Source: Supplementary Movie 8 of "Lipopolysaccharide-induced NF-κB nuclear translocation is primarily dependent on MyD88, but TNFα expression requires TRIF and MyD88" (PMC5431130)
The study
The authors film immortalised mouse bone-marrow-derived macrophages that are wild type or lack the TLR4 adaptor proteins TRIF, MyD88 or both. They follow, in single living cells given LPS, the movement of NF-κB (EGFP-tagged p65) and the activity of a TNFα promoter, to test a published mathematical model of how the adaptors contribute.

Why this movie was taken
It is the TNFα promoter channel for MyD88-deficient cells (printed label "mCherry in MKO"). Red is mCherry made from a TNFα promoter, so its brightness reports promoter activity; the EGFP-p65 channel is not shown here. Single panel. LPS (500 ng/mL) was added immediately before imaging. Confocal, one focal plane 0.96 µm thick, 40× oil objective with 2× zoom, one image every 3 min for about 15 h; the printed clock runs from 0 to 894 min in the usable frames. No scale bar is visible in the frames shown.

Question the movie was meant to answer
Does mCherry fluorescence in macrophages lacking MyD88 change over time after LPS, and if so, when and in which cells?

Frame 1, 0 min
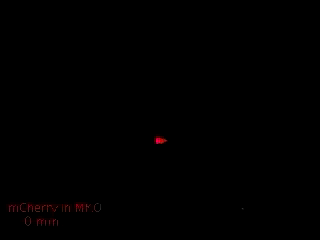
These macrophages sense LPS through TLR4 with its partners MD-2 and CD14. In wild-type cells, as known from other work, TLR4 at the plasma membrane recruits MyD88, which acts through IRAKs, TRAF6 and TAK1 to activate IKK; IκB is degraded and p65 enters the nucleus within tens of minutes. Receptor taken into endosomes signals instead through TRAM and TRIF, activating IRF3 and NF-κB. The cells here lack MyD88, so the experiment asks whether the remaining route, chiefly TRIF, can drive the TNFα promoter, when, and in which cells. The mCherry reporter must be transcribed, translated and matured before it glows, so it lags the promoter.

LPS has only just been added, and the population is at baseline. The companion EGFP-p65 movie of this field shows six macrophages, several cut by its edges, with p65 in the cytoplasm; none holds detectable mCherry. The one bright, tapered object is not among them. It lies in open space well away from every cell, is opaque in the companion bright-field movie, and glows in the EGFP channel too, so it is almost certainly autofluorescent debris and reports nothing about the promoter.

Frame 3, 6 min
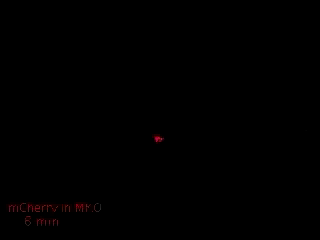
At 6 min the macrophages show no reporter response, and none could be expected yet: LPS must still engage TLR4, and in MyD88-lacking cells the receptor must probably be internalised before TRIF can signal, after which mCherry still has to be made and matured. The companion EGFP-p65 movie shows p65 still excluded from the nuclei, so here the dark field fits a pathway that has not yet reached the promoter.

The debris loses over 40% of its signal in the first 3 min and shifts slightly. This is not the TNFα promoter turning down: in bright field the opaque clump keeps its size and shape, so the change probably comes from settling focus, bleaching or image compression.

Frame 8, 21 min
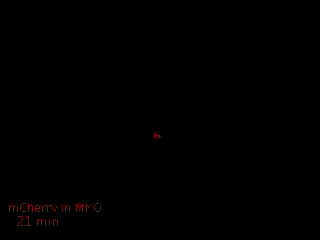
The macrophages still show no reporter output at 21 min, because p65 has hardly begun to reach the promoter. In the companion EGFP-p65 movie the nuclei remain dark against the cytoplasm, with at most a hint of filling in one spindle-shaped cell. In wild-type cells, as known from other work, p65 would typically be entering the nucleus about now. Without MyD88, TLR4 must probably reach endosomes before TRIF can activate NF-κB, and any new TNFα-promoter transcript would still have to yield mature mCherry.

The debris is clearly dimmer by 21 min and has drifted slightly, but its opaque outline in bright field is unchanged, so the loss says nothing about the cells. A barely detectable speck near the field's edge lies over a macrophage, but is far too small and faint to count as a response.

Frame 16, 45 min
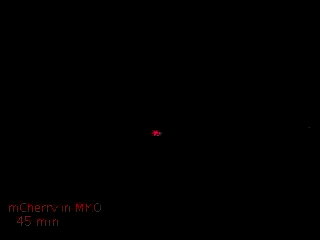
NF-κB is now active in some MyD88-deficient macrophages, although the TNFα reporter remains dark. In the companion EGFP-p65 movie, p65 fills the nuclei of two cells by 30 min; by 45 min one nucleus outshines its cytoplasm, and a binucleate cell shows partial entry. TRIF, acting from endosomes through RIPK1, TRAF6 and TAK1, is the likely driver, though other routes are not tested here. The pathway therefore works up to nuclear entry in at least part of this population. Silence at 45 min is still uninformative about transcription, because mCherry would need more time to be translated and mature.

The debris recovers most of its lost signal by 30 min and wavers to 45 min while its bright-field outline stays fixed. That wavering is not promoter output.

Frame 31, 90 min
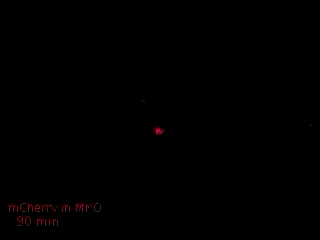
The MyD88-deficient macrophages complete a pulse of nuclear NF-κB during this interval without visible TNFα-promoter output. In the companion EGFP-p65 movie, p65 remains in the nuclei of the two strongest responders at 60 min and has largely left by 90 min, probably as newly made IκBα exports it. The binucleate cell and one at the field's edge show only partial entry, and two cells at the opposite edge show none. In the study's wild-type movie the first new mCherry appears at about 93 min, so darkness here may still be reporter delay.

A very faint patch appears at 90 min in open space outside the cells, where it is probably drifting debris. The large debris clump brightens by about a third within 3 min at 90 min, with no change in bright field. A recording or compression effect is likely.

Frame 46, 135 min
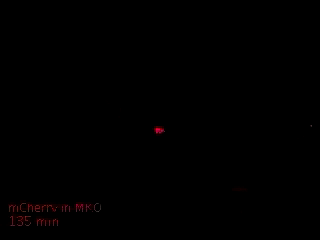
The binucleate MyD88-deficient macrophage shows traces in the mCherry channel, though at the edge of detection. A dim, elongated patch, clearest at 135 min, lies inside this cell, and weaker specks have come and gone there since 93 min. A cell at the field's edge shows similar traces. Their timing would fit a small output following the p65 pulse, which was partial in the binucleate cell. However, the edge cell showed no clear p65 entry, and the traces began just as the inert debris itself stepped up in brightness. A change in how faint signal was recorded, revealing basal mCherry or autofluorescence, is therefore at least as likely. In wild-type cells of the study, two cells that began dark have switched on by 135 min and one is already bright; nothing here approaches that.

The patch outside the cells at 90 min is gone by 96 min, as drifting debris would be.

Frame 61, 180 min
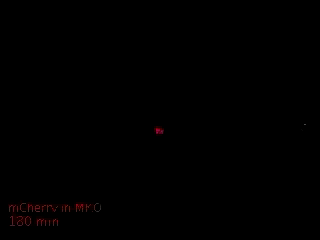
At three hours the MyD88-deficient macrophages show no sustained TNFα-promoter output, although p65 entered several nuclei during the first 90 min. In the study's wild-type movie, four cells that started dark have switched on by now. A block or weakness therefore lies after nuclear entry in the responding cells: promoter-bound p65 may be too little or too brief, or may lack the MAP-kinase and chromatin signals that MyD88 normally supplies. Poor reporter expression in these cells would look the same.

The traces in the binucleate cell did not build up. They flickered at shifting places until about 177 min and were gone at 180 min, when the debris also lost about a quarter of its signal. Since an inert particle changed at the same moment, the traces cannot be timed as a promoter switching on and off.

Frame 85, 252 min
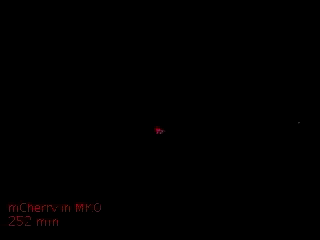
The MyD88-deficient macrophages still show no clear TNFα-promoter output at 252 min, and reporter delay no longer explains it. Their p65 pulse ended about two and a half hours ago, and in the study's wild-type movie four of six initially dark cells are strongly bright by now. mCherry matures within tens of minutes (PMC5802385 cites a few to several tens of minutes for fluorescent proteins), so a promoter fired hard by that pulse should have left visible protein. Nuclear p65 alone therefore appears insufficient here, probably because the pulse was short or because MyD88-dependent kinase signals are missing.

A few traces over the spindle-shaped cell around 225–231 min do not grow. The debris wavers without a sustained rise, and the small specks near the field's edge come and go without accumulating.

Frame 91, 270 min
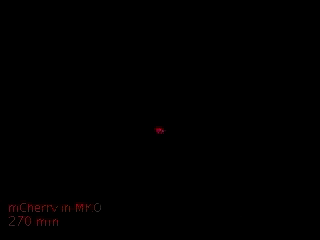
The MyD88-deficient macrophages did not visibly change between 252 and 270 min: no cell accumulates mCherry, and the nuclei in view in the companion EGFP-p65 movie remain low in p65. With little NF-κB at the promoter, a new burst of output would not be expected now. Eighteen minutes is short for a reporter, so this adds only a little to the case against strong early promoter activity; a very weak promoter could still be active below detection.

The debris stays in place, and its small change of profile is not matched by any change of its opaque outline in bright field. A speck near the field's edge is detectable at 264 and 267 min but gone at 270 min, so it does not behave like a cell building up reporter.

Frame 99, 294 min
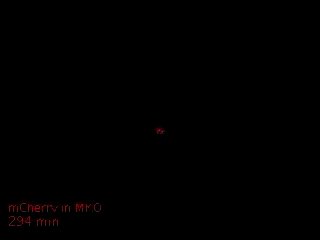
The MyD88-deficient macrophages still add no detectable mCherry by 294 min, so nearly five hours of LPS, including an early pulse of nuclear p65, have not driven the TNFα promoter hard enough to show. In the companion EGFP-p65 movie, the nuclei in view stay dark. Newly made IκBα and A20, known from other work to restrain NF-κB after its first wave, probably hold p65 in the cytoplasm; if so, the promoter had one brief opportunity and has had no clear second one.

The debris is brightest at 273 min and much dimmer at 294 min while its bright-field outline is unchanged, so this is not synthesis and loss of reporter. Tiny specks at 273 and 282 min lie outside the cells; the first is visible in the EGFP channel too, as drifting debris would be.

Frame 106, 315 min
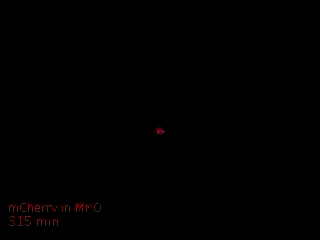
The MyD88-deficient macrophages did not visibly change their reporter output between 294 and 315 min: no cell accumulates mCherry, and p65 stays largely cytoplasmic in the nuclei that can be seen in the companion movie. The extra 21 min adds little to the case against a strong early response; weak output below detection is still possible.

The debris regains signal within 3 min, at 297 min, while its bright-field outline does not change, so its dip at 294 min carried no biological meaning.

Tiny specks at 297, 303, 306, 309 and 312 min all lie outside the macrophages. Those at 297, 306 and 309 min match small particles in the EGFP channel, and the last three lie successively nearer the edge of the field. They are probably drifting debris or cell fragments, not a macrophage building up mCherry.

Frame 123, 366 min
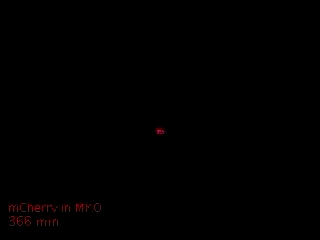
The MyD88-deficient macrophages still add no detectable mCherry by 366 min. By this time all six initially dark cells in the study's wild-type movie have switched on, the last two only at about 315 and 360 min, so a slow responder of wild-type strength should be emerging here too.

The silence also bears on one proposed amplifier: in fibroblasts studied elsewhere, the TRIF branch, acting through IRF3, induces TNFα, which is secreted and reactivates NF-κB through the TNF receptor. In the companion EGFP-p65 movie, the nuclei in view show no clear second wave of p65 in this interval, so such a loop is weak or absent here.

The debris varies without a trend. A barely detectable speck at 357 min lies over the binucleate cell but is gone by 366 min.

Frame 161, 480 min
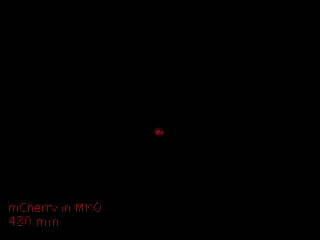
The MyD88-deficient macrophages still show no mCherry accumulation at 480 min. The dark field cannot be read as a total of everything the promoter has made, because the reporter does not simply add up: in the study's wild-type movie one responder is already fading by this time, so mCherry is probably lost or diluted over hours, unless that cell is leaving the section. A weak output could thus settle below detection. Strong output at any time so far is nonetheless unlikely, since images every 3 min would have caught it.

Faint traces over the spindle-shaped cell, a strong p65 responder early on, appear around 396–402 and 420–423 min and fade; they are too few and weak to call promoter activity.

The debris dips and recovers, and its grain is not lysosomal mCherry, since it is an opaque particle outside the cells.

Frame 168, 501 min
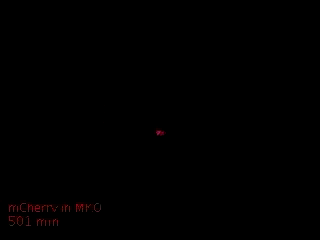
The MyD88-deficient macrophages did not visibly change their reporter output between 480 and 501 min: no cell accumulates mCherry, and the companion EGFP-p65 movie gives no clear sign of a new nuclear wave of p65. Another 21 min scarcely tightens the limit on weak promoter activity that eight hours of silence had already set. Only a barely detectable point flickers over the spindle-shaped cell at 498–501 min.

The debris keeps its signal to 495 min, is about a third dimmer at 498 min and partly recovers by 501 min. Its opaque outline in bright field does not change, so these rearranging grains do not show moving vesicles or a living cell; focus or image compression is the likelier cause.

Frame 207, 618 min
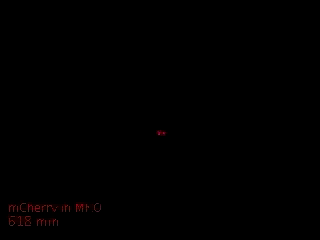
The MyD88-deficient macrophages still build up no visible mCherry by 618 min, and a late start to the TNFα promoter is becoming less likely. As known from other work, macrophages exposed to LPS for many hours become tolerant: internalised TLR4 is degraded, and negative regulators and repressive chromatin restrain TNFα transcription. Whether that develops fully without MyD88 is uncertain.

The cells remain active. In the companion bright-field movie most stay spread and keep changing shape, while one at the field's edge rounds up by 522 min and is replaced by smaller rounded bodies by 618 min, which could be division or death. A few faint points over the spindle-shaped cell persist to 537 min without growing, so they are not a convincing response.

The debris brightens at 540 min and fades again, with no change in bright field.

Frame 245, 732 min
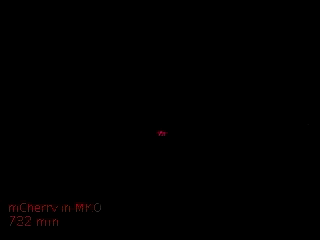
The MyD88-deficient macrophages still add no visible mCherry by 732 min, so more than twelve hours of LPS have not produced clear TNFα-promoter output. This does not mean that they ignore LPS, since p65 entered several nuclei within the first hour. In macrophages studied elsewhere, TRIF drives IRF3 targets such as interferon-β, and LPS delivered so as to engage only TRIF induces RANTES but not TNFα (PMC3615118). A selective response of that kind would fit these cells; output of other genes, or control of TNFα mRNA translation, would be missed by this reporter.

The debris rises and falls with no trend. Its persistence shows that the channel still detects signal, so complete loss of focus or detection does not explain the dark cells. A barely visible speck near the field's edge, present since 720 min, does not change and is not a candidate responder.

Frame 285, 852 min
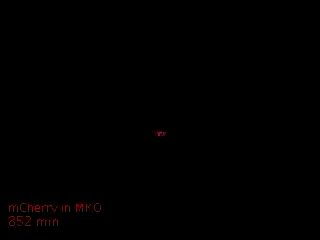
The MyD88-deficient macrophages still add no detectable mCherry by 852 min, so more than fourteen hours of LPS have recruited no visible late responder. Cell-to-cell variation matters here: in the study's wild-type movie the initially dark cells switch on anywhere between about 93 and 360 min and reach very different brightness. With only about six macrophages in this field, a rare responder could easily be missed, so the silence cannot be turned into a population frequency, nor does it show that every cell carries a working reporter. By now most wild-type cells have faded, so darkness this late means less than darkness between 4 and 10 hours.

In the companion bright-field movie a second cell at the field's edge has rounded up by 852 min, while the others remain spread or attached. The debris fluctuates without trend, and specks near the edge at 732 and 786–792 min do not last.

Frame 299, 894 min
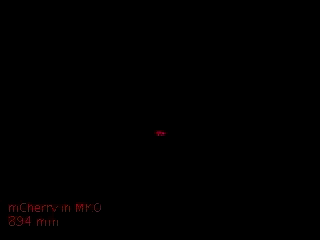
The MyD88-deficient macrophages end the recording at 894 min as they began, with no detectable mCherry in any cell after nearly fifteen hours of LPS. The only persistent signal is the extracellular debris, still in place.

For this field, then, no sustained LPS-induced rise in TNFα-promoter output is detectable at any time in about six macrophages, although the companion EGFP-p65 movie shows clear p65 entry in two of them and partial entry in two more between about 30 and 90 min. In the study's wild-type movie all six initially dark cells switch on, so the reporter can respond. The simplest reading is that without MyD88 a short pulse of nuclear p65, presumably driven by TRIF, is not enough to fire this promoter visibly, perhaps because kinase signals or sustained p65 are missing. Weak activity, rare responders, or cells lacking a working reporter remain possible; giving TNF or restoring MyD88 in these cells would test the last.

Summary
Macrophages detect LPS through TLR4. At the plasma membrane the receptor uses MyD88 for fast NF-κB and MAP-kinase signalling; from endosomes it uses TRIF, which is known from other work to activate IRF3 and NF-κB. These cells lack MyD88, so the TNFα promoter depends chiefly on TRIF, and mCherry reports its output after a delay for translation and maturation.

The companion EGFP-p65 movie shows six macrophages in this field. p65 fills the nuclei of two by about 30 min, enters partially in two more, and has largely left by about 90 min. Yet no cell builds up mCherry by 894 min. In the study's wild-type movie, six cells that start dark switch on between about 93 and 360 min. Without MyD88, nuclear entry of p65 thus seems uncoupled from strong promoter output. The one bright object is opaque, lies outside the cells and glows in both channels: it is almost certainly debris.

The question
The movie answers this for one small field. No sustained rise in mCherry after LPS is detectable in any of about six macrophages between 0 and 894 min. The brightness changes of the persistent object (present at 0 min, dim at 21, higher from 90 to 177, lower from 183 min) belong to debris, not to a cell. Traces at the limit of detection lie inside the binucleate macrophage from 93 to 177 min, with briefer ones in two others; they begin and end with steps in the debris' brightness, so a recording or compression effect revealing basal mCherry or autofluorescence is likely, and real weak output is not excluded. Rare responders outside the field, or cells without a working reporter, also cannot be excluded.

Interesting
First, p65 reaches the nucleus in some cells within about 30 min, but the promoter stays quiet. The pulse may be too short, or may lack MyD88-dependent kinase or chromatin signals; this is a guess. In peritoneal macrophages, LPS delivered so as to signal only through TRIF likewise induced RANTES but not TNFα (PMC3615118). Measuring nascent TNFα RNA and p65 at the promoter in these cells, and giving TNF or restoring MyD88 to check the reporter, would test it.

Second, cells without MyD88 differ in p65 entry: strong in two, partial in two, not seen in two, though field edges and the thin section limit this count. Differences in TLR4 uptake or TRIF level could cause it. Imaging labelled LPS uptake with p65 would tell.

Third, mCherry in most wild-type cells fades late in their recording, so the reporter probably turns over or is diluted instead of simply accumulating (moderate confidence; drift from focus could contribute). Blocking translation and following the decay would measure its lifetime.

